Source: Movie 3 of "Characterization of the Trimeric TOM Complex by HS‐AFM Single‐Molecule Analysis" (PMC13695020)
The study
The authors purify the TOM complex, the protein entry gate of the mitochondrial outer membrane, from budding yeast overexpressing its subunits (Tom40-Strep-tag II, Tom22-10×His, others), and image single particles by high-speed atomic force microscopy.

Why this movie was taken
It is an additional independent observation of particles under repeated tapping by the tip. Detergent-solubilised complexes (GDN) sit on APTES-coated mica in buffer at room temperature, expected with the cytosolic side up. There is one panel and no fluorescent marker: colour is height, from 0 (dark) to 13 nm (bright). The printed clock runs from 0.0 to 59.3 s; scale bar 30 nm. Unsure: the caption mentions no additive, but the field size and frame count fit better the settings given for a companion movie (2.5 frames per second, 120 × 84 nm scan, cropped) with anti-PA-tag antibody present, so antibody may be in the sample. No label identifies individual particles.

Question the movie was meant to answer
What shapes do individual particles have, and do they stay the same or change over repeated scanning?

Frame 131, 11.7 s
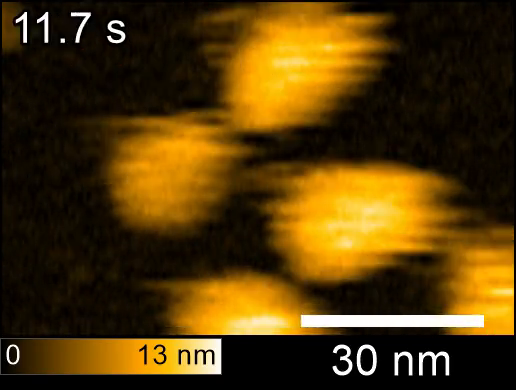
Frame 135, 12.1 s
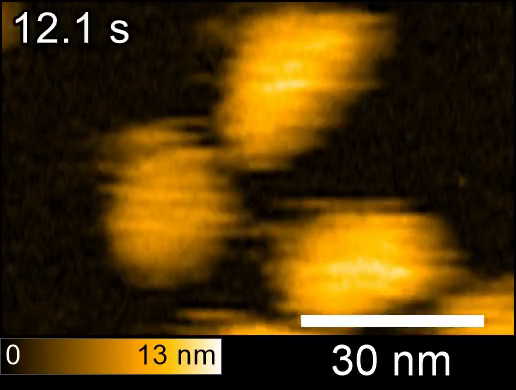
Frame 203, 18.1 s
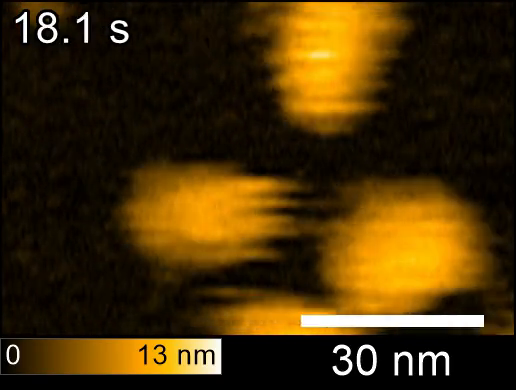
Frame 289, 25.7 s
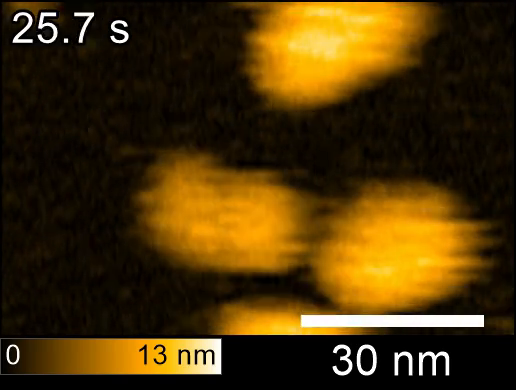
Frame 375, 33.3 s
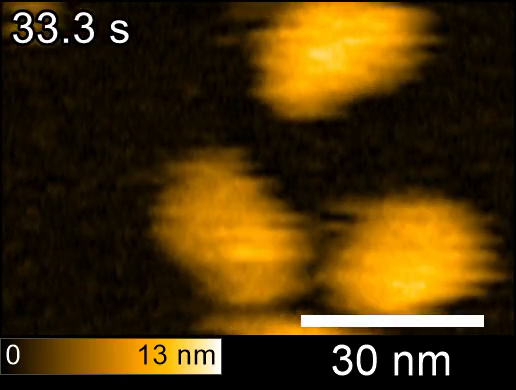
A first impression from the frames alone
Abrupt, lasting switch from round to elongated long before the late footprint loss. Seen: at 16.9 s the complex is about 23 by 22 nm, by 18.1 s about 26 by 16 nm, and the round outline never returns although earlier deformation at 4.0 s reversed within one scan. The right-hand dome on the same scan lines is unchanged, so drift or tip change cannot explain it. Inference: a trimer may open into a row, or the assembly may tip onto another face; this would be an intermediate more than 35 s before loss of a piece. Height is unchanged and the footprint falls only modestly.

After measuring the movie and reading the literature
One import-gate particle abruptly stretches before shrinking
In one particle of a mitochondrial protein gate, the outline changed within one 0.4-second scan from nearly round to stretched and stayed so for about 28 seconds, before it partly rounded up and later lost about a third of its apparent volume.

First, what is missing. This is one particle; it carries no label, so its number of units is unknown; the figure with its stills (S2A) could not be opened; and the long stretched stage was not found in either of the two other dissociation movies that could test it.

The TOM complex is the gate through which proteins enter mitochondria. Here one particle is tapped by an AFM tip for a minute. The first reader claimed an abrupt, permanent change from round to elongated at about 18 s, long before a piece was lost.

The abrupt change is real. Tracked over 149 scans, aspect ratio steps from 1.14 to 1.67 at 18.0 s at every threshold. The step is twice the largest elsewhere in the track and four times any in the neighbour. From 17.9 to 46 s, 69 of 70 scans exceed 1.4, against 4 of 45 before. Length grows by about 4.5 nm and width falls 2.6 nm, while height, area and apparent volume hardly move across the switch. Averaged scans show a dome turning into a two-lobed kidney. A larger loss, 36% of apparent volume, follows at about 52-57 s.

Three parts do not hold. The change is not permanent: the particle partly rounds up at 46-53 s. It was not steadily round before: it was already somewhat oval at 5.5-15 s and had lost apparent volume near 6 s. And the neighbour was not wholly unchanged: its measured area rose about 13% as the two came closer, so the shared border may add error. Volume also fell about 15% in the seconds after the switch.

The cause is untested. A toy simulation of three equal units favours in-plane opening over tipping, which should raise height, and over sudden loss of a unit, which should remove about a fifth of the area. But its fit is rough: measured aspect ratio is somewhat above, and area and height somewhat below, what it predicts. Only two lobes are resolved, and the particle has about two-thirds of its neighbour's apparent volume, so a two-unit particle is possible. Streaks along the scan lines at 18-21 s suggest the tip helped; the axis later turns away from them.

Movie 2 shows a similar stage for about one second; Movie 1 passes through a triangle. Movies 5 and 6 were only sampled by eye.

The source text already reports gradual deformation before dissociation and cites this movie. Nucleosomes show a reversible round-to-lobed stage before a piece leaves. What remains is modest: the timing and duration in a single particle.

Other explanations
1. Two-unit particle from the start or from near 6 s, whose two lobes spread or turn at 18 s (about 18%). For: only two lobes, apparent volume two-thirds of the neighbour, early volume drop. Against: the paper reports trimers as the main population, and tip-broadened volumes differ between particles. Not excluded.

2. A third unit lost at 18-21 s (about 10%). For: volume falls about 15% by 22-34 s, change point 20.8 s. Against: toy loss gives area -16 to -22%, volume -17 to -23% and only +1.1 to +1.5 nm in length, against +3%, +1% and +4.5 nm across the switch.

3. Scan-line drag, sliding or border sharing with the right neighbour (about 12%). For: right-edge streaks and long axis along the fast axis at 18-21 s, centres closing 33.0 -> 29.8 nm, neighbour's measured area rising as the switch occurs. Against: the shape lasts for 69 of 70 scans while its axis rotates.

4. Tipping onto another face (about 8%). Toy tilts of 30-90 degrees add at most about 1 nm of length and raise height by about 4 nm or more; measured is +4.5 nm and no rise. A tilt of 90 degrees does narrow the outline (AR up to 1.28), and soft or squashed tilts were not modelled.

5. Antibody or detergent arriving or leaving (about 5%). Presence of antibody is unknown; bright extra height at 4.4-5.5 s precedes the early volume drop, nothing similar at 18 s.

6. Tip change, drift jump or spliced frames (about 2%). No frame jump at 18 s; the largest are at 2.0, 4.0, 4.4, 12.1, 34.5 and 36.1 s.

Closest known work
PMC13695020 (source, opened): same movie; reports deformation before dissociation, described as gradual and via a three-lobed triangle. Left as new: the abrupt timing, the two-lobed shape, the roughly 28 s duration and the partial rounding, in one particle.

PMC10823521 (opened at passages), nearest other paper: HS-AFM of nucleosomes; a dimer transiently separates from the core, which 'sometimes reversibly transitions from a round to a more lobed shape', typically under 2 s before full loss. Same: reversible round-to-lobed stage before a piece leaves. Differs: other complex, shorter stage, many molecules.

Abstract only: PMC5684232 (two-step proteasome ring disassembly); PMC7496922 (HS-AFM tip disrupts binding); PMC7522991 (human TOM dimer structure).

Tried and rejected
First tracker call failed on a library argument and was rewritten. An untracked watershed merged or split the particle and was replaced by marker tracking at three thresholds. Rotated averages blurred the lobes; centroid-registered medians replaced them. Single extreme scans (12.5 s merge; 21.5 s at 5 nm) and the 57.5-60 s moment values, which include the fragment, were not relied on. Tilt and unit loss in the toy model fit the switch less well than opening, but the opening fit is also imperfect. Not run: per-scan tracking in Movies 5 and 6, tracking of the cut-off top and bottom particles, simulation from an atomic trimer.

